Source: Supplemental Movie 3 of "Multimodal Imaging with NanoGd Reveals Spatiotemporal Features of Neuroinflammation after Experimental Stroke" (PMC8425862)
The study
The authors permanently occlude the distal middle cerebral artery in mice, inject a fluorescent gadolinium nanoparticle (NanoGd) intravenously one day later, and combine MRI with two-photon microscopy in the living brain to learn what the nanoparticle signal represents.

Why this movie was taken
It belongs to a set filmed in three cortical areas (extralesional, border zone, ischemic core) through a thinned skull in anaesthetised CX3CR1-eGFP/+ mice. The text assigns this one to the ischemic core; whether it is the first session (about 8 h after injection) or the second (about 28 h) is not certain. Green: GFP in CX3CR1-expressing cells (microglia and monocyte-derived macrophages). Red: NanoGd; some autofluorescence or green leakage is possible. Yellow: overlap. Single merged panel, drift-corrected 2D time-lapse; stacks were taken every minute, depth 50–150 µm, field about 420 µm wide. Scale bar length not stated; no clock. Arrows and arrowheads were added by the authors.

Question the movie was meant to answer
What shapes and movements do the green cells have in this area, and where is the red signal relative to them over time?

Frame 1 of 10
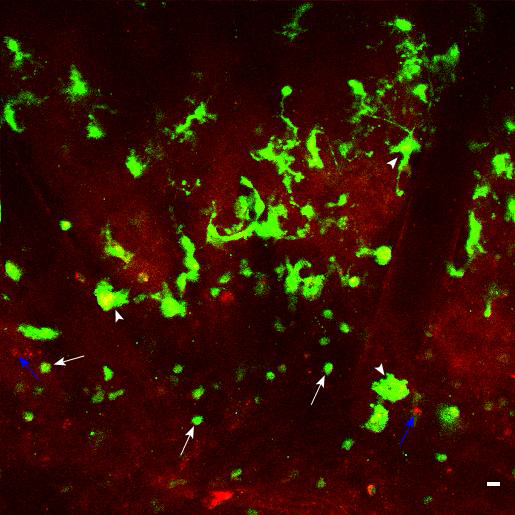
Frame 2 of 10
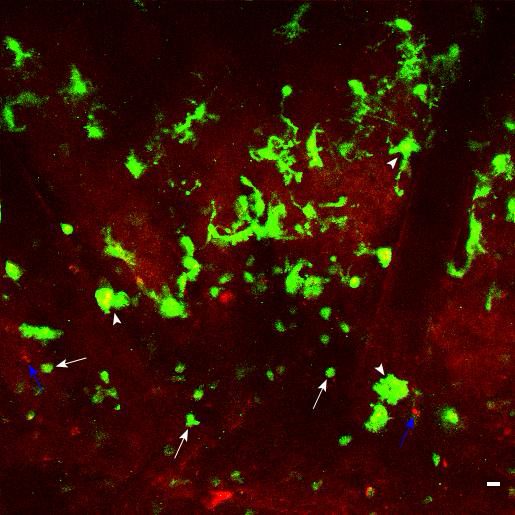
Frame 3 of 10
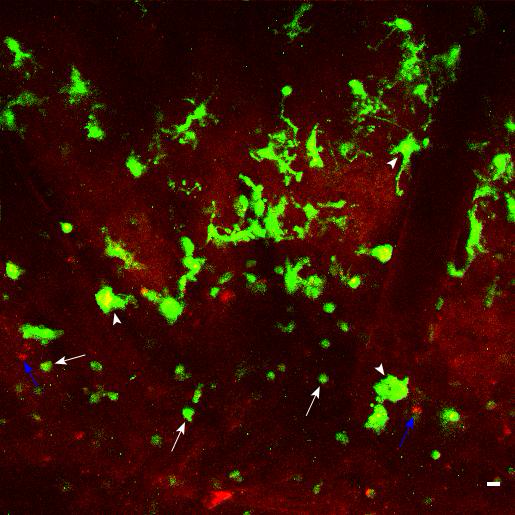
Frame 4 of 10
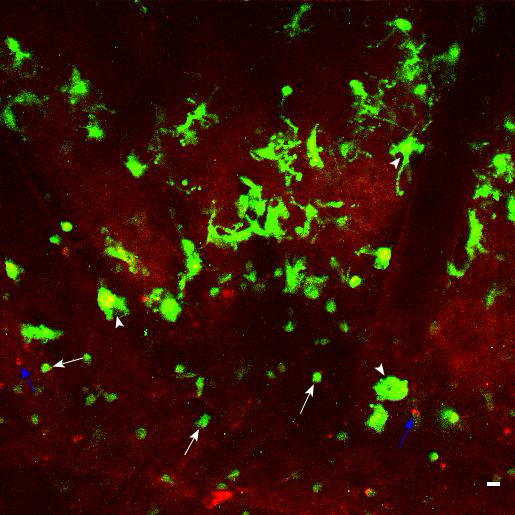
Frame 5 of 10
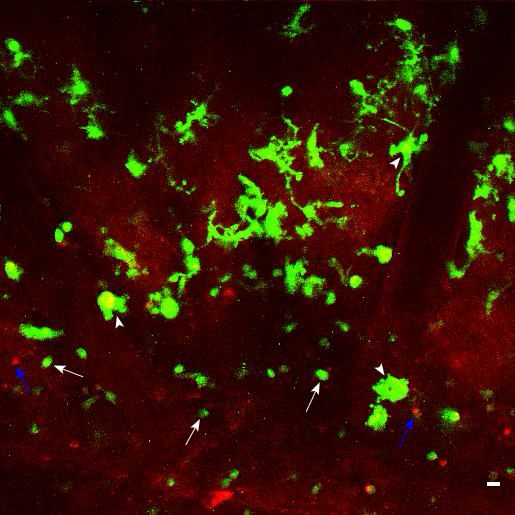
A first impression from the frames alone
A GFP-negative NanoGd carrier travels a long straight path while neighbouring cells wander. Frames: one NanoGd spot keeps almost the same heading for the whole movie in steps of about 8 µm, roughly parallel to the dark band. It passes two GFP cells without stopping, fades in frame 8 and returns farther along the same line. The compact GFP cells nearby stop, turn and double back. Known: neutrophils lack GFP in this reporter (PMC5097435). Inference: an unlabelled leukocyte carries NanoGd along a guiding structure such as a perivascular space or vessel wall, so some tissue NanoGd may be moved by cells and not spread only by leak.

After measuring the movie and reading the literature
One nanoparticle-bright spot glides straight through stroke tissue
In the stroke-damaged cortex of one mouse, one small nanoparticle-bright, almost GFP-dark spot, probably a single white blood cell, travelled about 70 µm in nine minutes in a nearly straight line beside a thin vessel-like streak; it was the only one of 115 tracked red spots in the movie to go so far so straight.

Two tests the interpretation needs could not be run: leukocyte labels (Ly6G, Ly6C) and a lumen dye with the 3D stacks. What follows about cell type and guidance is therefore inference.

One small NanoGd spot at the left of the ischemic-core movie makes the straight run described. It is above threshold in nine of ten frames, with a weak blob at the expected place in frame 8. It covers about 71 µm at about 8 µm/min, straightness 0.987, about 1 µm sideways scatter, with drift at most half a pixel. It is 1 of 115 red tracks in the movie, and 1 of 671 in six movies, with net travel above 50 µm; none of the other five movies has one. Shuffled frames produced such a track once in 150 runs, shifted frames never.

The contrast with neighbours is real but softer than claimed. The 35 bright small GFP tracks moved at most about 17 µm, median straightness 0.35, yet some short tracks were fairly straight, and GFP cells in other movies moved about 32 µm at 0.80-0.84.

Guidance is plausible only. The path runs roughly parallel to a thin lasting red streak but about 5 µm beside it, and diverges at the end.

'GFP-negative' is not secure. Dim green accompanies the spot in six of six clean frames and trails the red slightly. In this reporter neutrophils lack GFP and Ly6C-high monocytes have intermediate GFP, so a monocyte is possible. Against that, the other red-only spots sampled show similar green, the green fades, and half the offsets are below one pixel. Autofluorescence is untested.

The best reading is one NanoGd-laden leukocyte moving persistently. That cells, rather than leak, spread NanoGd cannot be drawn from one spot.

The authors already report highly mobile NanoGd-laden CX3CR1-GFP-negative cells in the core, suggest neutrophils, and discuss a Trojan-horse route. Fig. S6 shows this recording with arrows on other spots. I found no tracking in the text, Methods or figures examined. Neutrophils crawling along the perivascular region of inflamed brain have been filmed (PMC7753044), and motile neutrophils in stroke tissue too (PMC5854356). What remains new is one measured track. It is a real, single example of a known behaviour, and its absolute speed carries a twofold doubt because the scale bar and field size disagree.

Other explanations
1) GFP-dim Ly6C-high monocyte (about 20% overall). For: dim green, trailing; neutrophils lack GFP and Ly6C-high monocytes are GFP-intermediate (PMC5097435). Vessel lumen of similar red in Movie 1 has green about 0.5, against simple leakage. Against: the other red-only spots sampled show similar green, the signal fades, and autofluorescence is untested.
2) Cell crawling or slow plug inside a vessel (about 20% as a location, compatible with a leukocyte). For: straight and steady. Against: path is beside the visible streak; lumen unmarked.
3) Free aggregate carried by fluid (about 8%). Against: steady slow rate for nine minutes; not excluded.
4) Wrong linking of different spots (about 3%): 1/150 shuffles, 0/150 shifts.
5) Drift or display artefact (under 2%): at most 0.5 px drift against 8-11 px steps.

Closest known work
Nearest: PMC8425862 (opened, source): the same recording, mobile NanoGd-laden GFP-negative cells proposed as neutrophils; left as new is only the measured straight track of one unmarked spot.
PMC7753044 (opened, passages): two-photon film of neutrophils crawling along the perivascular region in LPS-inflamed mouse brain; differs: no stroke, no nanoparticle.
PMC5854356 (opened, passages): neutrophils highly motile in parenchyma after photothrombosis, nearly immotile on microglial contact; differs: no nanoparticle.
PMC6513908 (opened, passages): neutrophils in perivascular spaces and parenchyma of the infarct core; differs: images in the passages are fixed sections.
PMC5097435 (opened, passages): reporter expression by leukocyte type; differs: no motion in the passages.
Abstracts only: PMC9672103 (abluminal neutrophil motility in venules); PMC10323616 (nanoparticles hitchhiking on neutrophils into ischemic brain).

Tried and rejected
Drift. False linking (shuffle and shift nulls). Path on the streak itself: rejected, it is offset. Secure GFP-negativity: not upheld. Secure GFP-positivity: not upheld either, since other red-only spots have similar green. Shuffle nulls for Movies 1, 2, 5, 6 did not finish. Scale: the bar (about 12 px) is about 10 µm at the stated field, but the legend says 20 µm; if the legend is right, distances and speed double, straightness does not change.

